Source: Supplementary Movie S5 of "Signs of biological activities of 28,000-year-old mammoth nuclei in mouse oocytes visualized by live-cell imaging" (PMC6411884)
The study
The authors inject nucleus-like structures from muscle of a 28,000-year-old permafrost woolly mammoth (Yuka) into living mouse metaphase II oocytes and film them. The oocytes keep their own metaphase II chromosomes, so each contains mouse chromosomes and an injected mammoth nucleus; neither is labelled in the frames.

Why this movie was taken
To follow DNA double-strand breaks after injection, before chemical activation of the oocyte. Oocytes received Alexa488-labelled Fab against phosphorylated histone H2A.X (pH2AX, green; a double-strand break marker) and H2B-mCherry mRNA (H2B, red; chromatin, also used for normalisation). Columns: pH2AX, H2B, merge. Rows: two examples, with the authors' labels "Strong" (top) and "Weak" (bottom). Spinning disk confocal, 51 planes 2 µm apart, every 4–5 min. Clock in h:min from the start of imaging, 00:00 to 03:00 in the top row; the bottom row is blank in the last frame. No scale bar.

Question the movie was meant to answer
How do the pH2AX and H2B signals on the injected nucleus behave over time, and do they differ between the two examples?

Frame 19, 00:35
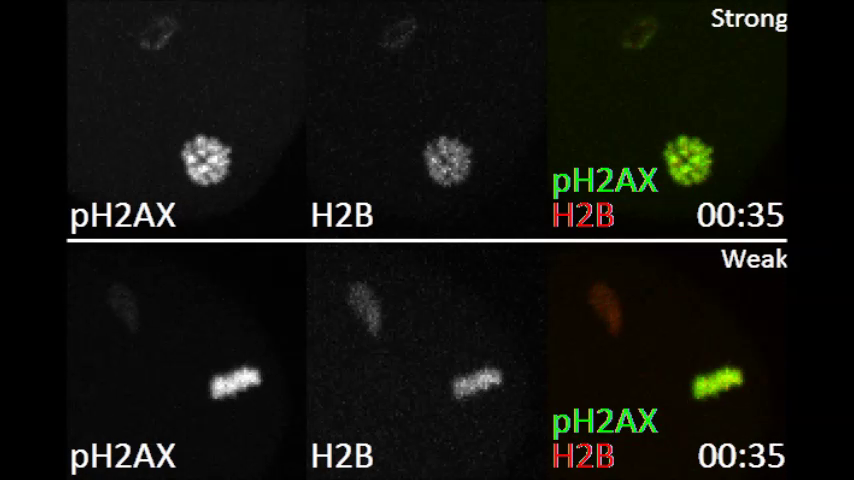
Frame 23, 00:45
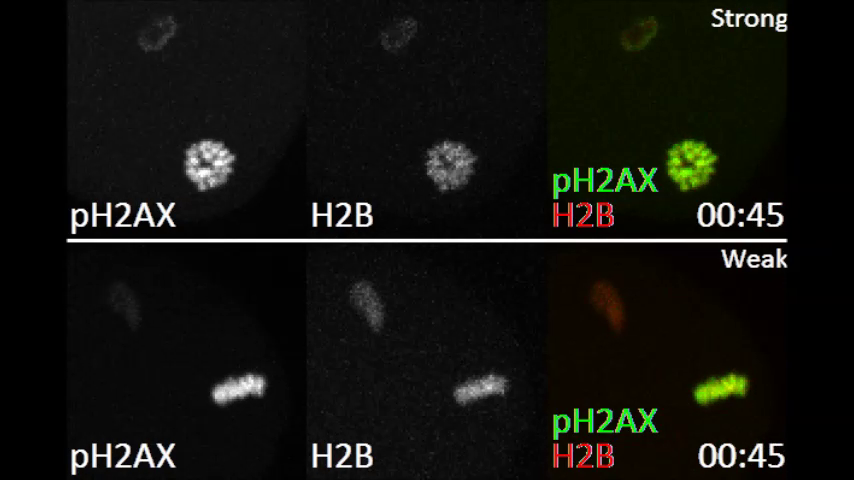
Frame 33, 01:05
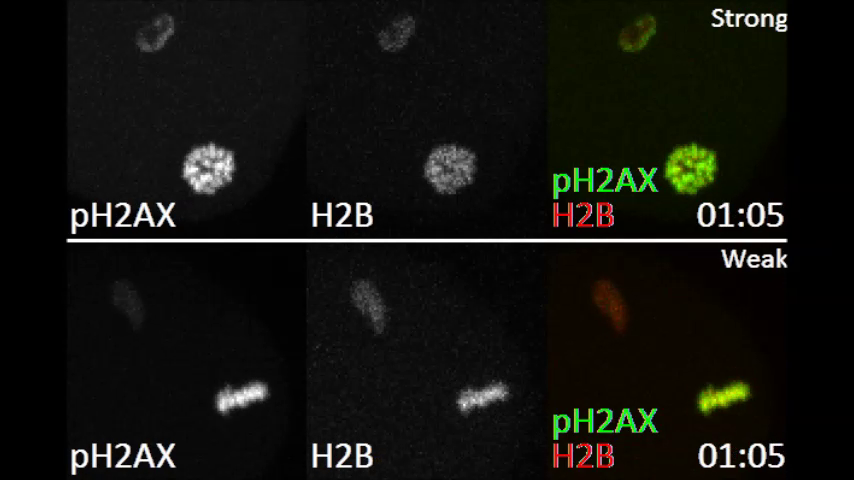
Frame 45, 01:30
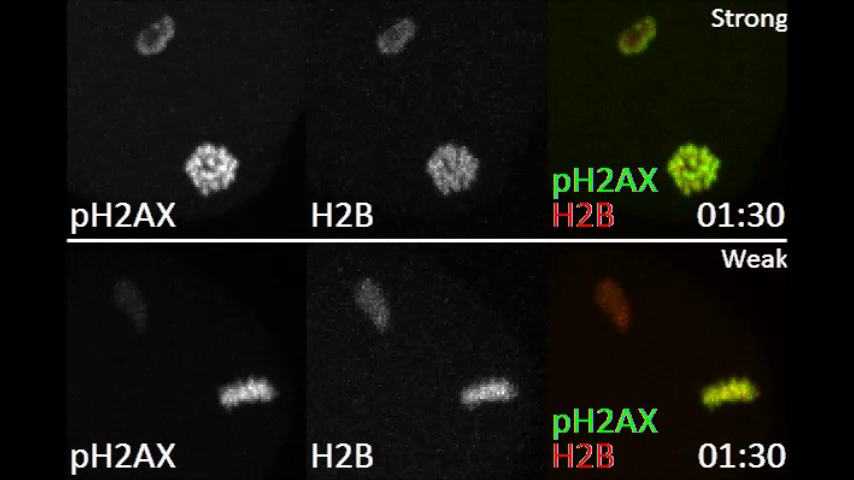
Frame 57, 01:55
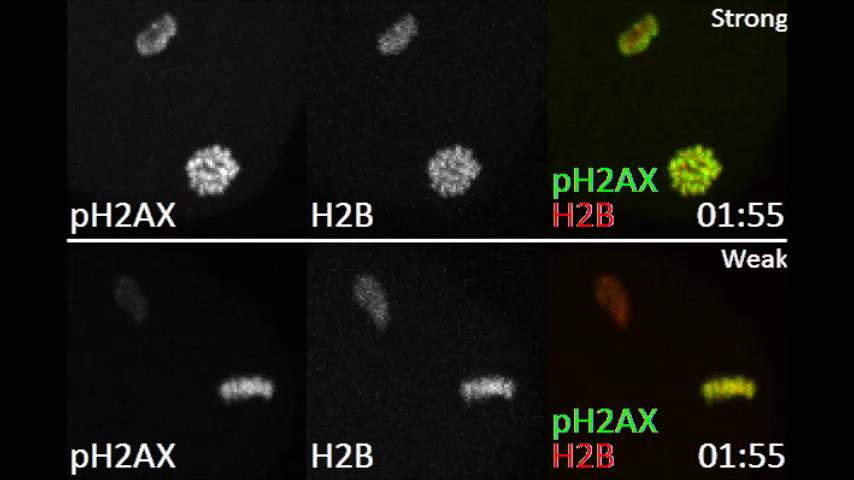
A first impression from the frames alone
PH2AX and H2B are locked in time over the whole nucleus but unlocked in space. Whole-nucleus pH2AX per H2B stays nearly flat during a more than twentyfold rise, yet the rim ends pH2AX-rich and the core H2B-rich. Histones H2A and H2B are known to be deposited as dimers, so a common loading step bringing in H2A.X with H2B could set the constant total ratio, and local kinase activity or breaks could set the rim. In that reading the rise in total mark reports remodelling and only the local excess reports damage. In frog eggs, sperm chromatin remodelling loads egg H2A.X-type histone, so this is plausible, but it is not shown here.

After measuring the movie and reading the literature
Damage mark and new histone rise together
In one filmed mammoth nucleus, the one with the most damage signal, the damage mark and newly added egg histone rose more than twentyfold in step for three hours, while the edge kept about 1.6 times the centre's mark-to-histone ratio, an edge enrichment the authors had already noted.

When an old nucleus enters an egg, egg histone H2B settles on its DNA and H2A.X becomes phosphorylated, which is read as DNA breaks. The first reader saw both rise together in the Strong nucleus but in different places.

What cannot be tested comes first. No movie shows total H2A.X, DNA ends or kinase inhibition, and no other movie shows pH2AX before activation. The full pattern, a proportional rise with a rim excess, is seen in 1 of 2 pre-activation nuclei; the rim in 1 of 4 nuclei overall.

In that one nucleus the observation is firm. pH2AX and H2B rose 20- and 25-fold with log-log slope 0.99 (0.94-1.02). The rim had about 1.6 times the core's ratio under six channel registrations. Other nuclei lack it: rim/core 0.93 in Weak, 1.07 and 1.00 in S6.

'Unlocked in space' needs correcting. Rim, middle and core each rose nearly in proportion (slopes 1.04, 0.96, 0.99), and the ratio map was largely fixed from 30 min. Each zone is locked at about its own ratio.

The cause is inferred. A shared gate, such as slow opening of the chromatin, would make both signals advance, with breaks or kinase activity setting the amount of phosphorylation. Arrival of H2A.X together with H2B is one version of this gate. Several measurements count against making loading the general cause. Mouse chromosomes in the same oocyte gained 1.78-fold H2B with no pH2AX gain (slope 0.00). After activation, S6 Strong gained 1.8-fold pH2AX with level H2B, and S6 Weak lost pH2AX with level H2B. Weak was not proportional at first (slope 1.17, 1.01-1.34) and settled 3.5-fold lower, as in the authors' own index. Residual fluctuations of the two channels do not match. The claim that only the local excess reports damage is not supported, since the nucleus-wide ratio itself differs and rises with induced damage in the authors' sperm series.

The authors already state that damage accumulates at the nuclear periphery and show this nucleus enlarged (Fig. 4f). They plot the ratio at 3 h and then only after activation, so the pre-activation course is unplotted. Frog work describes egg H2A.X-F loading and damage-independent phosphorylation; pH2AX rings are known in apoptotic cells.

What remains new is narrow: in one nucleus before activation, raw pH2AX followed H2B in every zone, so its rise alone does not time new breaks. The authors' choice to use the ratio already guards against this.

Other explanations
1. Joint loading of H2A.X-H2B dimers with a fixed phosphorylated fraction (first reader; a special case of the above): about 20%. For: zone-by-zone proportionality. Against as sole cause: 3.5-fold Weak/Strong gap and the dissociations of a check. Test needed: tagged H2A.X; cannot be run. Its corollary, 'only the local excess reports damage', is not supported: the nucleus-wide level differs between nuclei, and in the authors' sperm series the whole-nucleus ratio rises with induced damage.
2. Independent processes with similar smooth curves: about 20%. For: n = 1, no shared residuals, Weak not proportional early. Against: slopes near 1 in three zones.
3. Optical, display, bleed-through or registration artefact: about 5%. Against: six registrations, other objects without the rim, H2B flat while pH2AX nearly doubles in S6.
4. Fab access: about 5% for the time course; for the rim it stays open. For: pH2AX starts hollow and fills inward, rim/core pH2AX 1.08 at 70 min to 0.92 at 180 min. Against: cytoplasmic Fab level steady and the ratio gradient does not fade.
5. More breaks at the rim: the authors' reading of the rim; compatible, untested, and not an alternative for the time course.

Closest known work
Nearest: PMC6411884, the source (opened). Same nucleus, peripheral pH2AX stated, whole-nucleus ratio at 3 h. Left as new: the proportional pre-activation rise in one nucleus and the steady ratio in each zone.
PMC4191874 (opened, passages): frog egg H2A.X-F is more than 50% of H2A; its C-terminal serine is phosphorylated in eggs independently of damage signals (it cites earlier work), and it is deposited on sperm chromatin. Same idea of egg histone loading; different species, isoform and mainly another residue, no imaging of H2B against pH2AX.
PMC10163350 (opened, passages): same Fab in human cells after laser damage; minutes scale, no histone loading, no rim.
PMC4979483 (opened, passages): pH2AX ring with TUNEL ring in apoptotic lymphocytes; same ring geometry, different cause and cell.
Not opened (search only): PMC9256722, PMC4156308. No paper on H2A.X replacement after mouse nuclear transfer appeared in my searches; that is a limit of the search, not proof of absence.

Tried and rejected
Misregistration: panels offset by about 1 px; rim/core survives six shifts, left-right asymmetry does not reliably. Saturation in S5 Strong: excluded; in S6 Strong pH2AX has up to 206 bright pixels, so its rise is if anything underestimated. Repeated and blended frames removed. Bleed-through excluded by S6. General edge optics excluded by mouse chromosomes, Weak and S6 nuclei. Residual co-variation sought and not found. Constant ratio in Weak from the start: rejected. S1 for a hollow H2B start: nuclei too small. Figure 4a sperm rim could not be measured, only seen. 2D display images of unknown projection; the authors measured in 3D.

